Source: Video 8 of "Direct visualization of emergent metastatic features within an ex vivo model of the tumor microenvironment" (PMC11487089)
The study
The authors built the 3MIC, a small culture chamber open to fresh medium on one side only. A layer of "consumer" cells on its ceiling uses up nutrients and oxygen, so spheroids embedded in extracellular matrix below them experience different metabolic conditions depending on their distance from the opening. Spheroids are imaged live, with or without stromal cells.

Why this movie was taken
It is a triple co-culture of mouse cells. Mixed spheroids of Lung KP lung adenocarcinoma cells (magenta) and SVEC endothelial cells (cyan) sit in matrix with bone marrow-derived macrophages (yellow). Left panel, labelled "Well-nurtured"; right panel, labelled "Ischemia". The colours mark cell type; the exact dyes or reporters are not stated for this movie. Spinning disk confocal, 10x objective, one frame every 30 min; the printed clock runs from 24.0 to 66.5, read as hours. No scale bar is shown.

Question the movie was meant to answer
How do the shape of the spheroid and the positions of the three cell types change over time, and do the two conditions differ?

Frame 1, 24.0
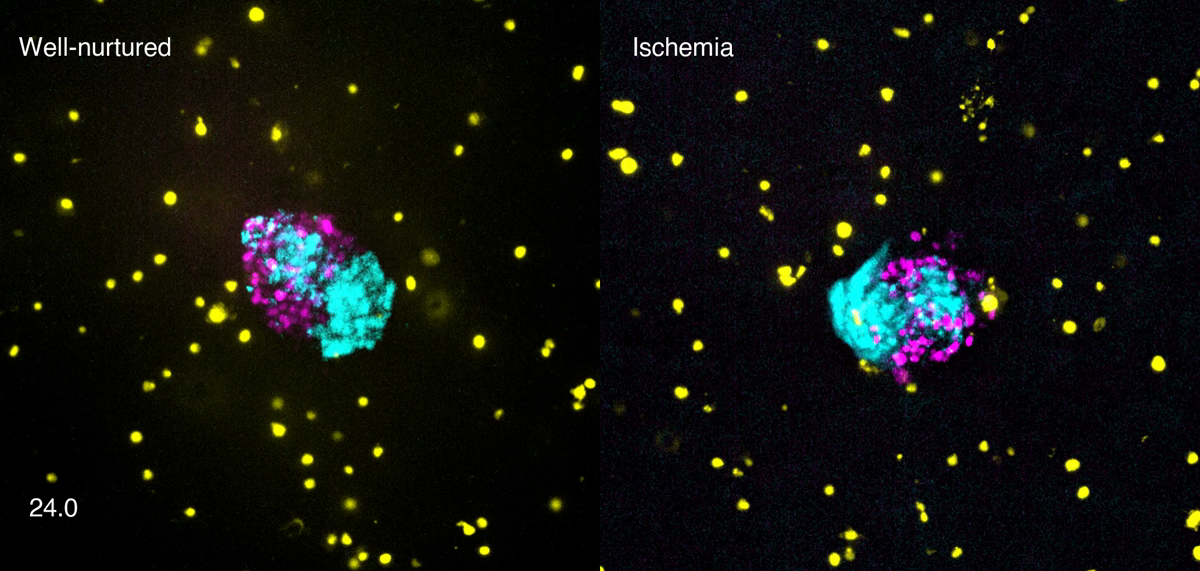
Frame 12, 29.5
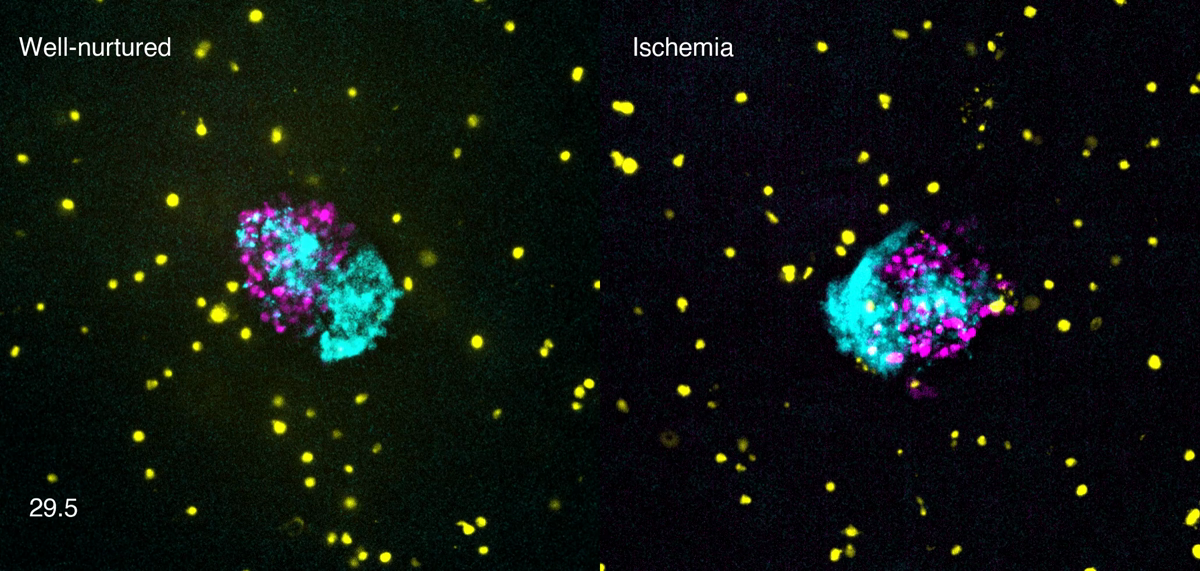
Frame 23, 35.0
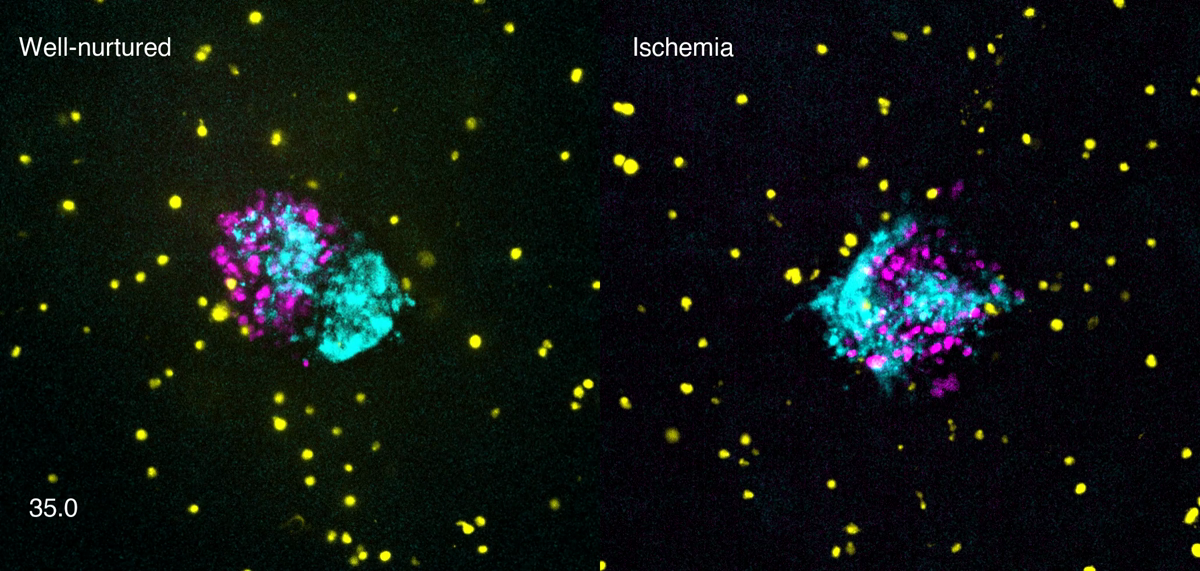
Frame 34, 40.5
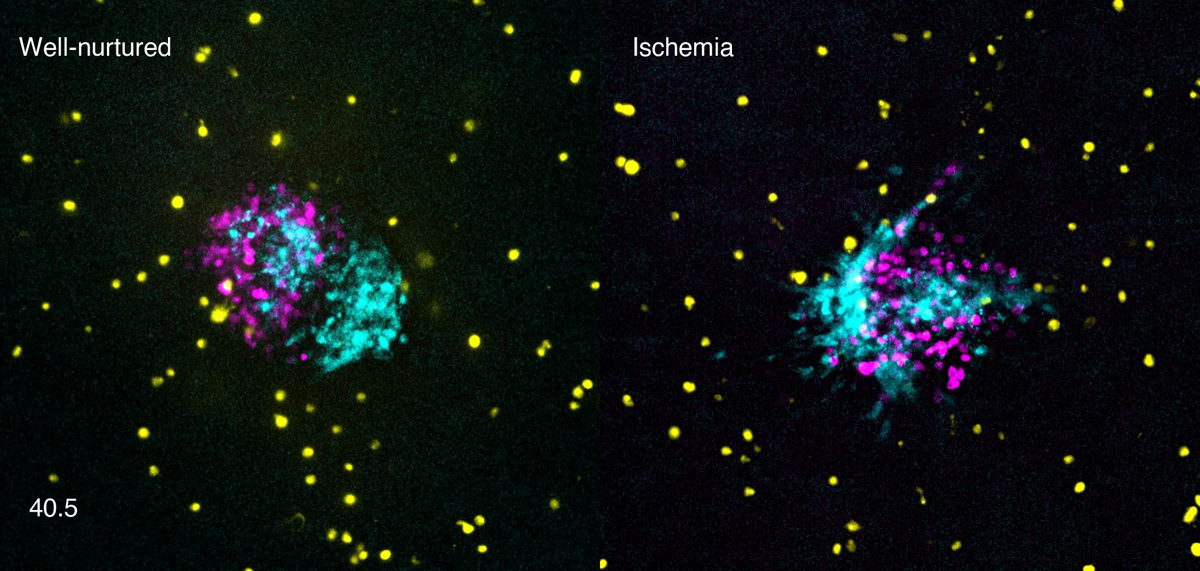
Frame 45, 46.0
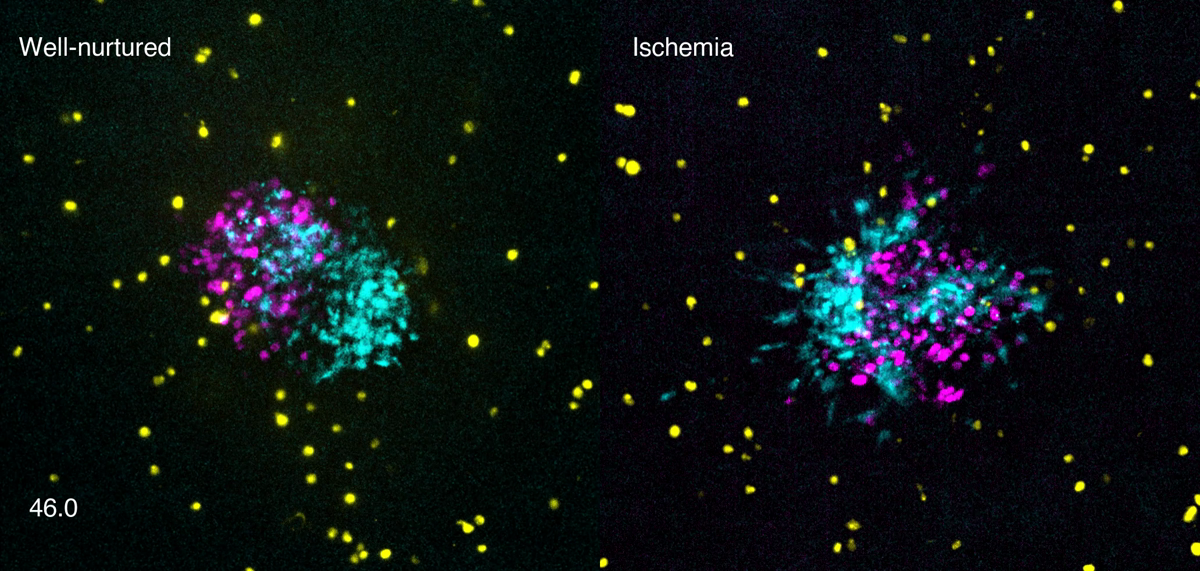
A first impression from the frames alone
Matrix seems drawn in while cells crawl out, more in ischemia, with no recoil after the cap breaks up. Seen: macrophages on all sides shift toward the spheroid, about twice as far in ischemia. They slow by about 50 h and stay put. SVEC and Lung KP cells move outward past them; the macrophage pair beside the endothelial cap ends up inside the endothelial fringe. Known: contracting spheroids draw in collagen and make radial fibres. Inference: macrophages act as passive markers of matrix traction, and the lack of return after the cap separates suggests plastic remodelling. Both conditions slow together, so gel settling or consolidation could contribute. Stronger traction in nutrient-poor cells would be unexpected for a costly process.

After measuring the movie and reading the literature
Matrix seemingly drawn inward as spheroid cells disperse
Macrophages around two spheroids (57 of 58 followed when well fed, 40 of 40 in ischemia) shift smoothly inward, about twice as far in ischemia, then stop without springing back; a gel pulled in by the spheroids is the likeliest but untested cause.

First, what is missing: no beads, no fibre images, no spheroid-free gel and no myosin block exist in these files, so matrix traction is inferred. Each condition is one spheroid.

Macrophages embedded around both spheroids do move inward: 57 of 58 followed in the well-nurtured panel and 40 of 40 in ischemia, with little sideways motion and shifts that shrink with distance. Only 40 of 75 ischemic objects could be followed throughout. At 200 px the shift is 7.5 px in well-nurtured and 13.8 px in ischemia, with separate confidence intervals. Endothelial and tumour cells spread outward, in ischemia to about 200 px.

Crawling or carried? Carriage fits best. One shared time course holds about 99% of radial motion, and far macrophages wander only 0.2-0.3 px. Five objects followed in a fragmented cluster also move in. Against this, they move less than the fitted field, and three nearby objects move 14-26 px where four others move about 6 px. Depth differences or some active crawling, known in contracted collagen, could explain that.

The movie does not show plastic remodelling. Neither panel recoils after 58 h, but recoil is expected only if pulling ends. The well-nurtured spheroid, which did not break up, plateaus on the same schedule. In the nearest published system, collagen flow almost stops while cutting reveals stored tension.

Convergence repeats in both other macrophage movies, 4 of 4 panels. Ischemia is larger in both by point estimate but separates in one, on 13 and 9 tracks. With endothelial spheroids the well-nurtured panel leads early, and the ischemic one speeds up late instead of slowing. There, uniform or constant fields fit as well, and in both ischemic panels the fitted translation differs from the spheroid's own shift. A gel-wide flow therefore remains possible, and the ischemia effect is a lead.

The source paper reports tumour protrusions seeming to drag macrophages in Video 7 and proposes pulling; Fig 6 and Fig S6 plot no displacement. The pixels suggest a broader pull, present in well-nurtured panels too and, in Video 7, early when protrusions are few or short. Inward gel flow with outward invasion and later slowing is established. What may be new is a larger pull under consumer-generated ischemia, for which a limited search found no match. Beads, many spheroids along the gradient, spheroid-free gel and late myosin inhibition would decide it.

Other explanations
1) Directed macrophage crawling as main cause: about 0.1; as a minor contribution about 0.35. For: macrophages can actively outrun dragged beads toward a contraction source (PMC6478854); some ISC objects outrun neighbours. Against: shared time course, tiny wander, cluster objects move too.
2) Gel settling, consolidation or gel-wide flow as main cause: about 0.12. For: same time course in both panels; V6 fits uniform or constant fields as well; ischemic V6 and V7 translations differ from the spheroid's shift. Against: in the main movie the field decays with distance and converges near each spheroid.
3) Individual dragging by tumour protrusions, the authors' suggestion: about 0.02 as main cause here. For: authors report it in V7. Against: distant macrophages on all sides move together, including in WN with few protrusions. May act locally; not tested cell by cell.
4) Stage drift, zoom or display artefact: about 0.01. WN frame 1 has different display scaling, which does not move positions.

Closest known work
NEAREST: PMC4896628 (opened). CT26 spheroids, n=19: collagen flows inward, decays radially, precedes invasion and almost stops by 66 h; cut collagen at 48 h still recoils. Same: inward gel flow with outward cells and late plateau. Left as new: macrophages as markers, endothelium, and larger inward shift under consumer-generated ischemia (this pair only).
PMC7192581 (opened): spheroid contractility by bead displacement in collagen, notes possible plastic strain; no ischemic gradient in passages read.
PMC10585335 (opened): lung cancer spheroids with stromal cells including endothelium in a separate layer; deformation and invasion negatively correlated, whereas here the more invasive panel deforms more.
PMC6478854 (opened): macrophages both dragged with collagen and actively attracted by fibroblast contraction; attraction stalls at tensional homeostasis.
PMC13768457 (opened): matrix landmarks drawn in around MDA-MB-231 spheroids.
PMC11069407 (abstract only): glioblastoma spheroids draw in far-field matrix.
Searches on hypoxia or metabolic stress with spheroid matrix contraction gave no direct match; limited search.

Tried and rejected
Uniform and constant inward fields were fitted: 1/r was best in the main movie, but not in V6 overall or V7 ischemia. Fitted decay exponent has wide limits (0.46-1.31 WN, 0.06-2.42 ISC), so no rheology inferred. First-pass V6/V7 radial numbers discarded because translation, text and scale bar contaminated them; replaced by a check. Late outward return sought and not found. Debris as internal bead: direction agrees, amplitude falls short. Not run: effect of the lost ISC tracks; per-macrophage protrusion contact; 3D motion. V1-V5 not opened, as their captions mention no embedded macrophages.

